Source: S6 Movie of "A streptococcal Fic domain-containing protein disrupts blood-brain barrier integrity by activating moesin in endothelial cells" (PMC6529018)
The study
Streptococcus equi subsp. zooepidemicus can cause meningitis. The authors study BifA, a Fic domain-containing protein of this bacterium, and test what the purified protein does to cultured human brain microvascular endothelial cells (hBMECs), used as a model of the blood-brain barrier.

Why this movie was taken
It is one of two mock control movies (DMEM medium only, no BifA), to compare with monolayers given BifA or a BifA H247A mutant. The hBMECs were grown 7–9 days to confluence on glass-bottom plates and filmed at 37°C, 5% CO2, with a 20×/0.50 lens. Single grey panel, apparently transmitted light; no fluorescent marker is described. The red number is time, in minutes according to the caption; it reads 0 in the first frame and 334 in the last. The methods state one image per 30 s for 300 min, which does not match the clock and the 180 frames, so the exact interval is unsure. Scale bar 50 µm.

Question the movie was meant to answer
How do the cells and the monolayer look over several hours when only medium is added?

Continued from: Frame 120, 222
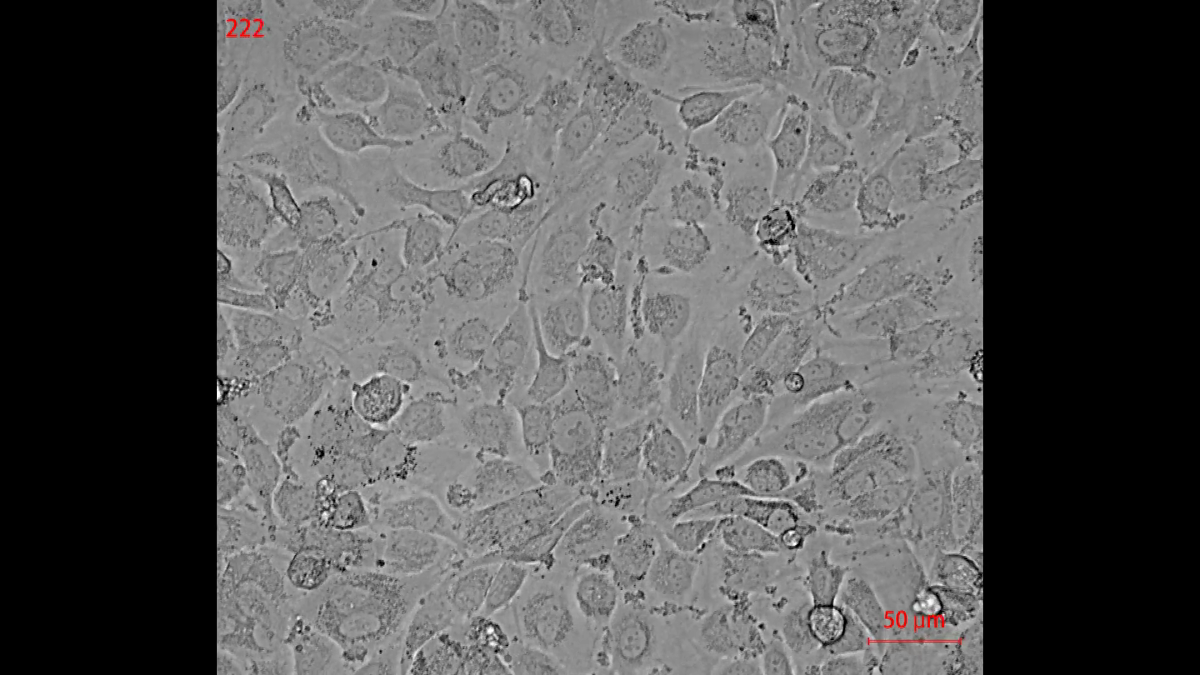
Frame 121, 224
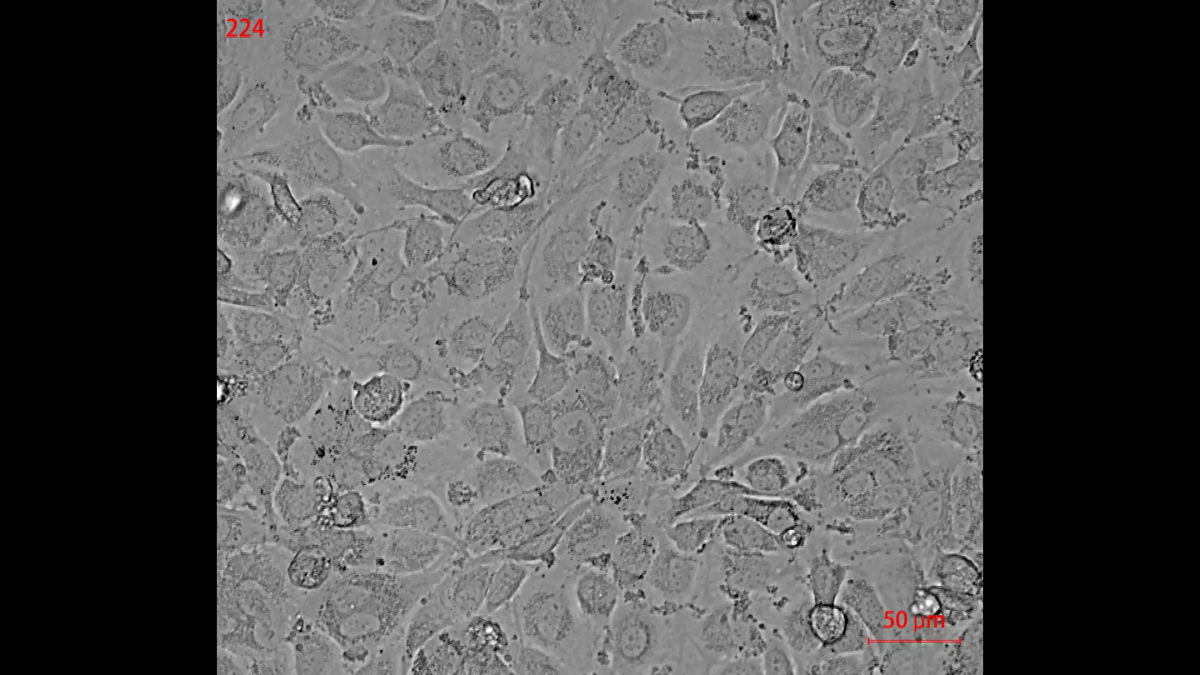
The endothelial sheet holds its arrangement over these two minutes. The cells around the collapsed spindle cell keep their places, with no sign that tension released by its broken strand spreads through the monolayer.

The clearest newcomer is a blurred, bright body over a granular cell at the upper left. The cell beneath keeps its outline and granules, so it has probably not rounded up or started to bleb. The body lies out of focus and was absent two minutes earlier, which suggests a floating cell or shed fragment drifting above the sheet; a similar body crossed the lower left near 166-172. Its source cannot be traced, so it does not count as a further cell loss.

At the lower left, the clear sphere on the vesicle cluster lengthens slightly, as fluid or cytoplasm still shifts within the remnants. The compact granular cell beside it keeps its border. The knobbed remnant at the left edge stays attached. The large round cell still shows no cleavage or detachment.

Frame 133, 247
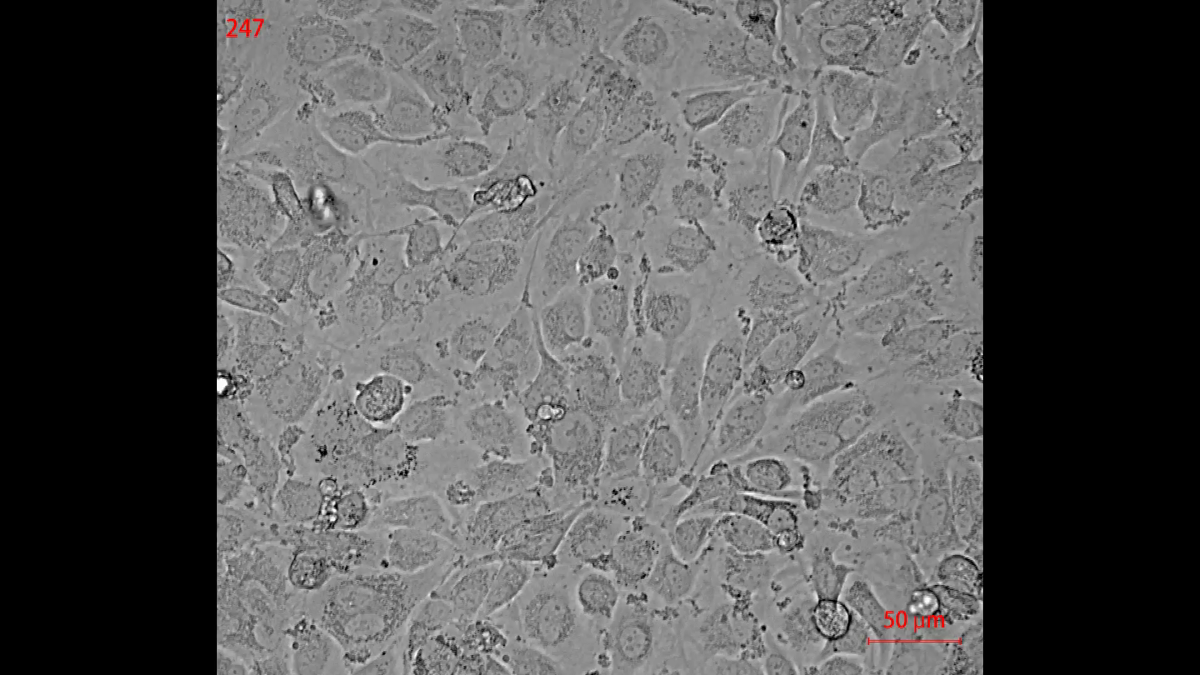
A small endothelial cell wedged below the broad end of the long-process cell probably dies, and it collapses in place. At 228 and 230 it still has an oval nucleus and a smooth border. By 231 the nucleus is no longer recognisable; a clear sphere roughly 11 µm across sits at its upper end and a row of dark beads runs along its former body. The sphere turns brighter by 235 and is two-lobed by 247 among scattered beads. Loss of the whole cell shape within about two minutes fits apoptotic contraction and fragmentation, although no marker reports it. The long-process cell above keeps its own outline and process, so it did not blister.

Elsewhere shape changes still run both ways. The dark-edged cell near the top right of centre softens its border for a time, while its neighbours to the right draw out sharper, tapered edges. At the lower left, the vesicle cluster changes little.

The blurred body is out of view from 226 to 235, then reappears and jumps between positions while the cells beneath stay unchanged, which strengthens the floating-debris reading. The large round cell stays attached and uncleaved.

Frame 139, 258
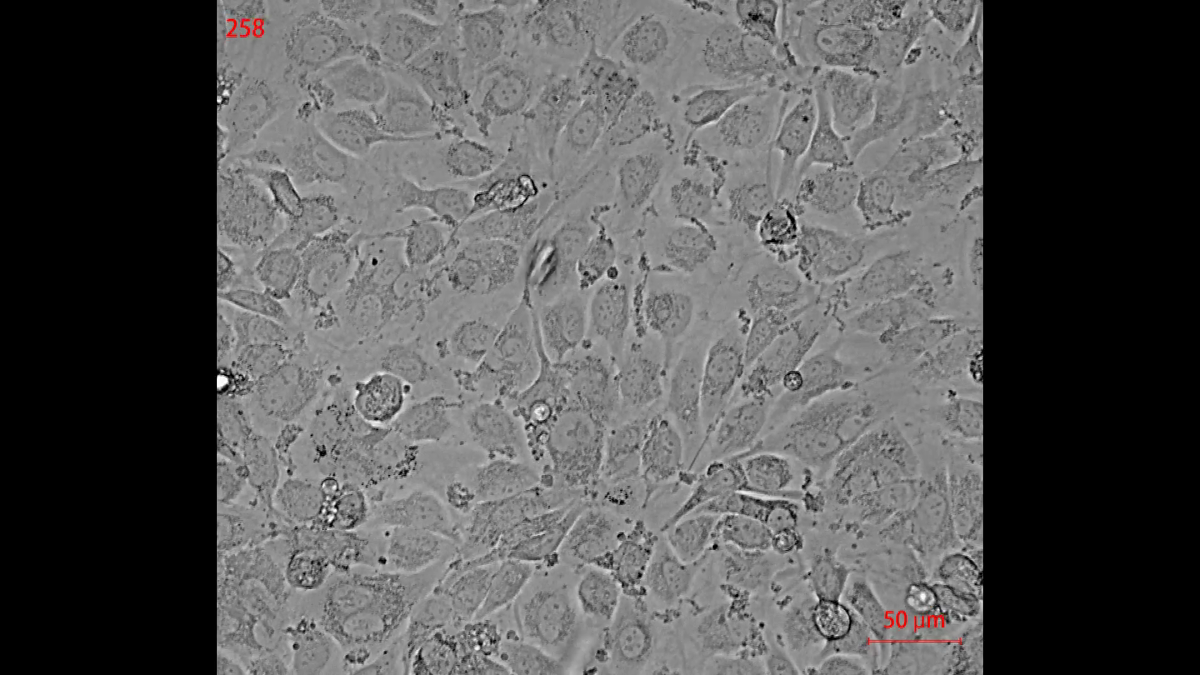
Another endothelial cell, below the clear area, probably starts to die near the end of this interval. It is spread and granular with a visible nucleus until 252; by 256 it has pulled in sharply, and at 258 dark knobs crowd its tapered corners. Contraction before fragmentation fits caspase-driven actomyosin tension, though recovery is still possible at this point.

Near the centre, the remnants of the small cell below the long-process cell keep rearranging: the two-lobed body becomes one bright sphere by about 252, with a chain of dark beads beside it. The long-process cell keeps its spread body. At the upper-left edge of the field, a bunch of bright vesicles is in view by 248, probably another fragmented cell, but its earlier shape lies out of view.

Right of the small clear area, the oval cell loses its sharp rim and broadens slightly, probably as cortical tension relaxes, while its left slender neighbour stays drawn out. The blurred body drifts over roughly 120 µm in 11 minutes, turning as it goes. That is far faster than endothelial crawling and leaves the cells below unaltered, so it floats in the medium. The large round cell remains attached and uncleaved.

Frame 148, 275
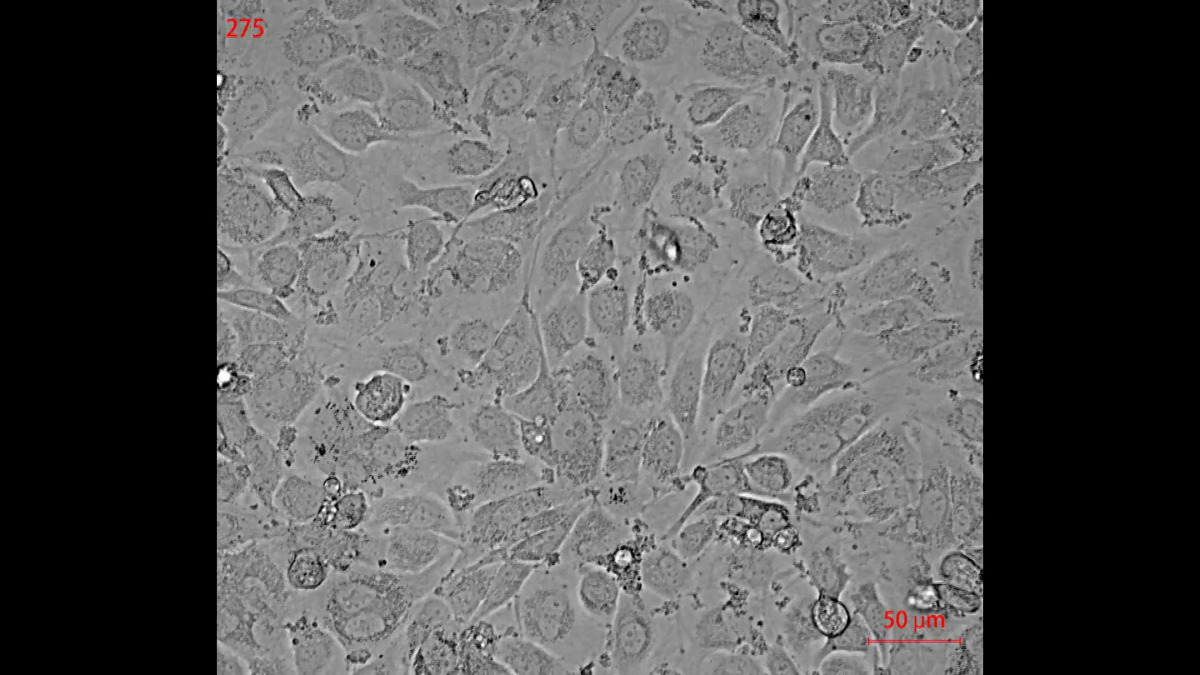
Two endothelial cells probably fragment in this interval, and the remains of an earlier one appear to be taken in by a neighbour. Below the clear area, the contracted cell breaks into dark beads at 259-261 and bears a clear sphere about 12 µm across by 263, which is smaller and brighter at 275. Right of the clear area, the cell below the dark-edged one gains beads along its border from 259-261; by 267 its nucleus is no longer recognisable, and a clear sphere dominates its vesicles from 271. The dark-edged cell between this and the older remnant keeps its own nucleus, so death picks out individual cells.

Near the centre, the sphere and beads of the collapsed small cell persist until 272. By 274 they have given way to a smooth-bordered pocket holding two bright inclusions. A neighbour may have engulfed the remains, as human umbilical vein endothelial cells can engulf dead cells (PMC6695441); rupture and flattening of the remnant is the main alternative.

The floating body shifts quickly, then wavers in one area, perhaps loosely caught. Most of the surrounding sheet keeps its arrangement.

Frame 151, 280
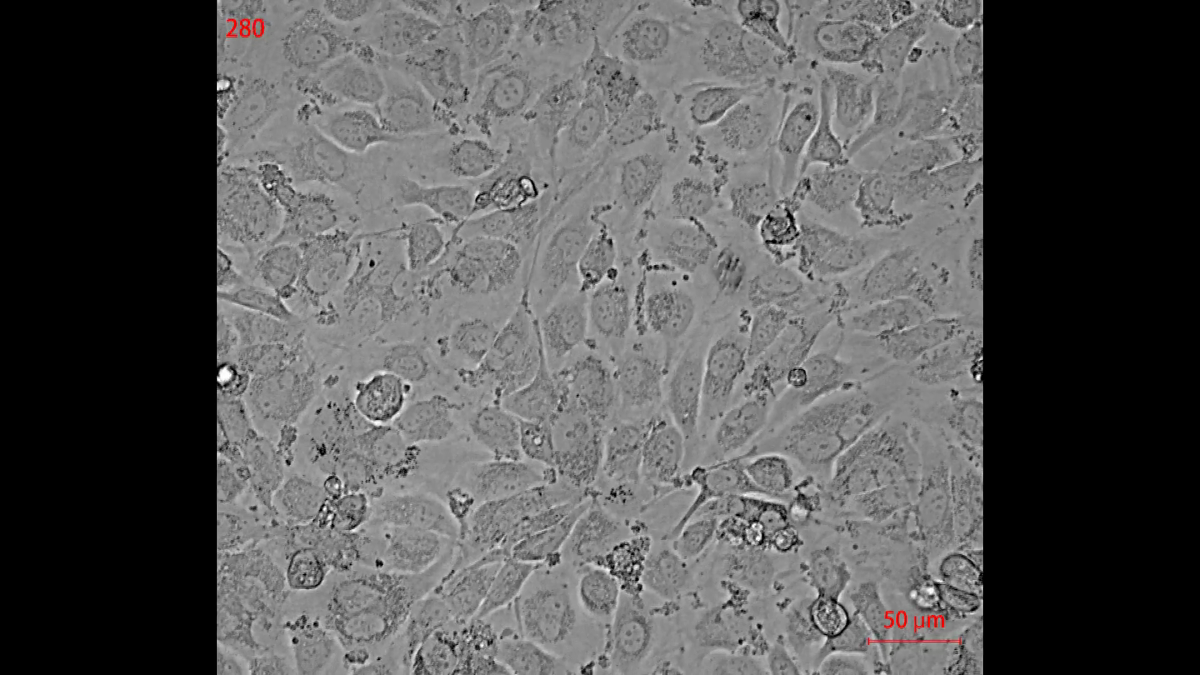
Another endothelial cell probably enters the blebbing phase of death and can be followed in place. In the upper left, a narrow, sharply outlined cell is smooth at 275 and 276. By 278 its outline has broken into small knobs, which persist at 280 while its neighbours keep their shape. Collapse within about two minutes fits caspase-activated ROCK1 driving actomyosin contraction and blebbing, although violent non-lethal blebbing is still possible. No obvious hole opens beside it.

Below the clear area, the fragmented cell's large sphere shrinks at 276, is bright again at 278, and gives way to a cluster of small vesicles by 280, so its remains still swell and shrink. Near the centre, the bordered pocket loses one of its two bright inclusions from view and keeps its smooth outline. At the left edge, the knobbed remnant gains a smooth rounded rim, which may be another engulfed remnant or a swelling one. The fragments right of the clear area change form without further cell loss, and the large round cell is unchanged.

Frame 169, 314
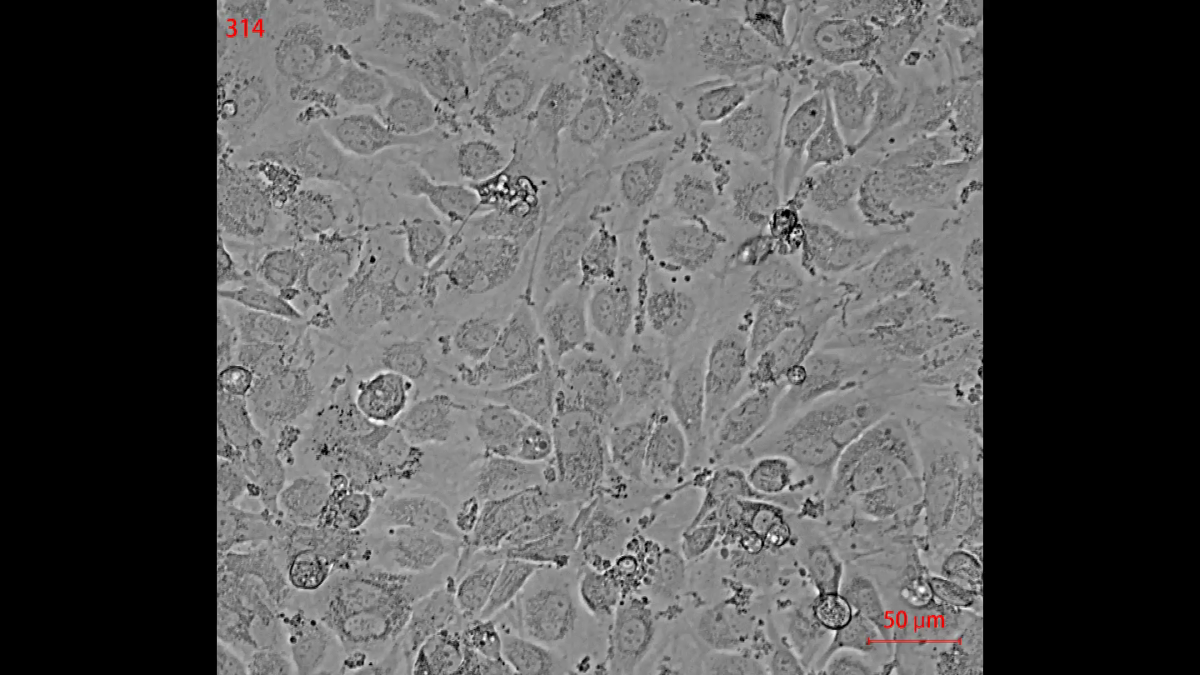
Two more endothelial cells probably die, yet most of the sheet stays attached. Upper right of centre, a dark rounded cell shrinks from 291, narrows by 297, puts out a clear bleb at 299 and is knobbed by 300. The already refractile upper-centre cell holds its form to 299, shows its first bright spheres at 300 and is a bunch of them by 303. In the upper left, the knobbed cell swells into clear blisters by 286-291 and is a cluster of small vesicles by 314; below the clear area, the beads of the fragmented cell spread apart around one sphere. Plain medium may contribute, since serum deprivation induces caspase-dependent death in some endothelial cells (PMC5520733) but spared wild-type brain endothelial cells in another study (PMC4957214); imaging stress is also possible.

Near the centre, the pocket comes to lie at the tip of a neighbour that also holds a nucleus; its bright inclusions turn partly dense and it rounds up by 310-314. That favours engulfment and digestion.

A bright body beside the upper-right cell appears at 300, just as the nearby floating body vanishes, so it is probably the same debris. Right of the clear area, the oval cell rounds again by 308. The large round cell is unchanged.

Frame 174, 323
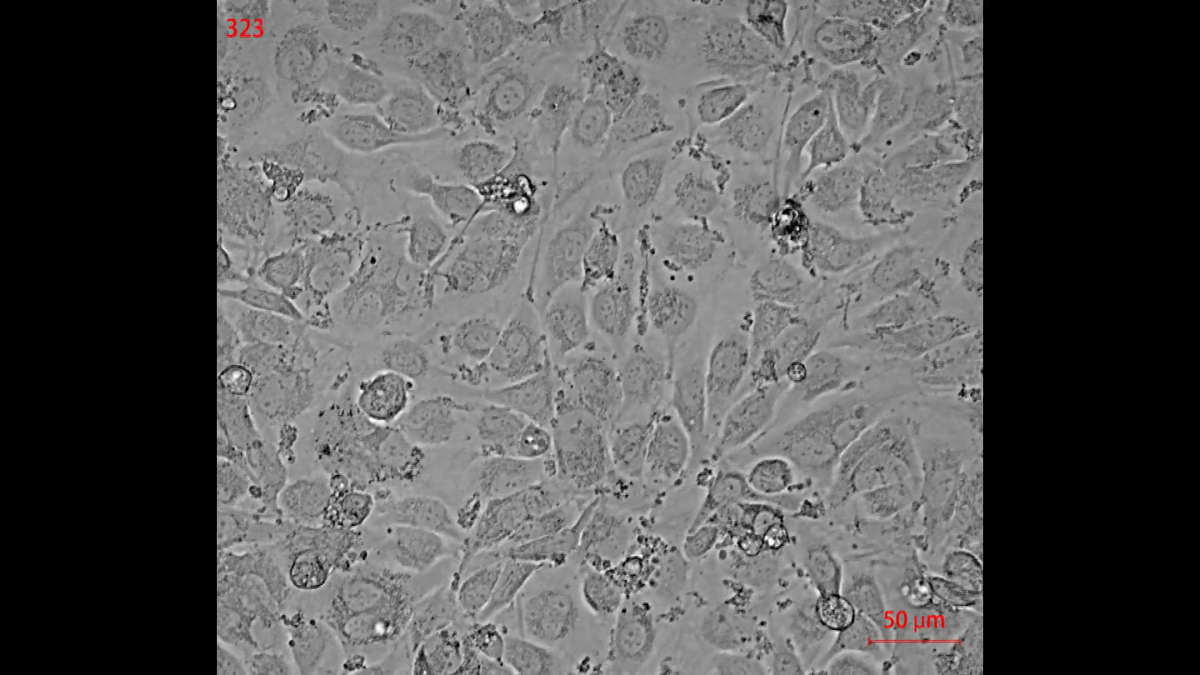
The dying-looking endothelial cells keep reorganising their fragments, but no clear new collapse appears in these nine minutes. In the upper-centre cell, a clear sphere stands out at the cluster's edge by 316. By 323 the vesicles have drawn into a darker mass with a few bright, compact spheres. The upper-left cluster also tightens around one sphere, which has been there since before 314 and is sharper from 317. Residual actomyosin contraction could pull these remnants together, or swollen vesicles could lose fluid or fuse; without a membrane-integrity dye, apoptosis and secondary necrosis stay unresolved. Near the centre, the pocket at the neighbour's tip becomes rounder and darker-rimmed around its bright and dense contents, as expected if engulfed remains are being packed and digested.

The knobbed cell upper right of centre remains in place. The bright body beside it fades, brightens and shifts before it can no longer be seen separately at 323; it was loosely held, and may now overlie the cluster or have drifted off.

Neighbours of these clusters stay spread, with no obvious hole, so damage remains local. The large round cell is unchanged.

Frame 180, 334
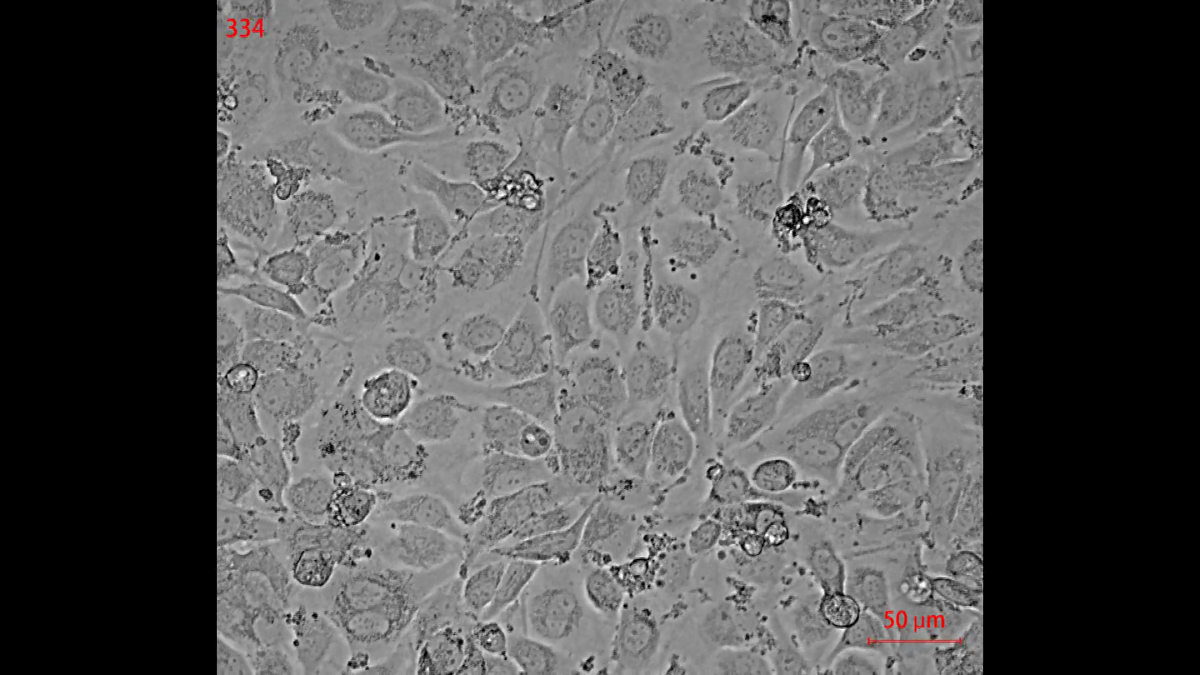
After more than five hours in medium alone, the endothelial sheet remains largely attached, with probable death scattered through it as single cells, about a dozen in this field. In the upper-centre remnant, the bright sphere at its edge dims and the mass opens into clearer spheres by 334; vesicles may swell, separate or change focus. Near the centre, the rounded pocket with dense contents persists at its neighbour's tip.

Beside the knobbed cell upper right of centre, a blurred bright body appears at 325, sharpens by 327 and resolves into a compact group of vesicles that stays to 334. This is probably the floating debris returning and settling in focus; a late burst of blebbing from the cell itself could look similar.

Neighbouring cells keep their places, and the large round cell never divides or detaches in 334 minutes, arguing strongly against normal mitosis. This control therefore shows reversible shape cycling plus a rising background of probable cell death, without sheet-wide retraction or an obvious open gap. A BifA effect should exceed or differ from that baseline; junction tightness and permeability remain unmeasured here.

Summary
Brain endothelial cells keep a sheet closed by balancing junctional and matrix adhesion against actomyosin tension. In medium alone, they fluctuated around that balance. Between 0 and 103, some cells narrowed while others spread; one compact cell near the top centre flattened fully, so compaction was not necessarily death, and no cell collapsed.

From 110, single cells collapsed, often within two to four minutes, into beads, vesicles and clear spheres, and none of them spread again. This happened at the lower right (110), right edge (131-142), bottom edge (134-138), the spindle cell right of the clear area (188-192), lower left (198-207), left edge (200), the small cell below the long-process cell (231), below the clear area (256-263), below the dark-edged cell (259-271), upper left (278), and upper right of centre and upper centre (299-303). Vesicles at the upper-left edge by 248 suggest one more. The strand that broke at 222 belonged to the collapsed spindle cell. Neighbours stayed attached, no obvious hole or sheet-wide retraction followed, and I saw no clear division. Rho GTPases and caspases are inferred; no marker reports them.

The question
The movie answers this clearly for gross morphology. Most cells remain spread, with visible nuclei and largely the same neighbours, and edges reshape reversibly. About a dozen cells in a field of roughly a hundred probably die, all after the first 100 minutes. Similar vesicle clusters appear late in the other mock movie, so this is not peculiar to one field.

It answers only partly for the barrier. Junctions, thin lamellae and permeability are invisible without labels or tracer. In a companion BifA movie the change looks different: a smooth, ragged-edged opening grows to roughly 40 µm by 185 as surrounding cells draw back, with few fragmented cells. Gap opening, rather than scattered blebbing, is therefore the feature to compare with controls. One field per movie limits this.

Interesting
1. Most collapsing cells were flat just before they failed, whereas some of the most refractile cells (the large round cell, a lower-left round cell and a lower-right one) lasted to 334. Refractility is therefore a poor guide to death, although three compact cells did collapse late. Fairly sure of the pattern, unsure of cause; serum lack or imaging stress could contribute. Test: caspase-3/7 and membrane-integrity dyes, with and without serum, and in low-light dishes.

2. Remains of the cell that collapsed at 231 are replaced at 274 by a smooth pocket, which by 314 is a rounded body with dense contents at the tip of a nucleated neighbour. The left-edge remnant also gains a smooth rim after 274. Engulfment is plausible, since human umbilical vein endothelial cells can take up dead cells (PMC6695441), and it would help a sheet clear its dead without a gap. Moderate confidence. Test: confocal imaging with a membrane label and a pH-sensitive dye.

3. A large lower-left cell appears to contain two nuclei from 35 to 334, perhaps after failed cytokinesis or fusion. Moderate confidence, because overlapping cells could mimic it. Test: nuclear and VE-cadherin staining, then compare border remodelling with that of mononucleate cells.

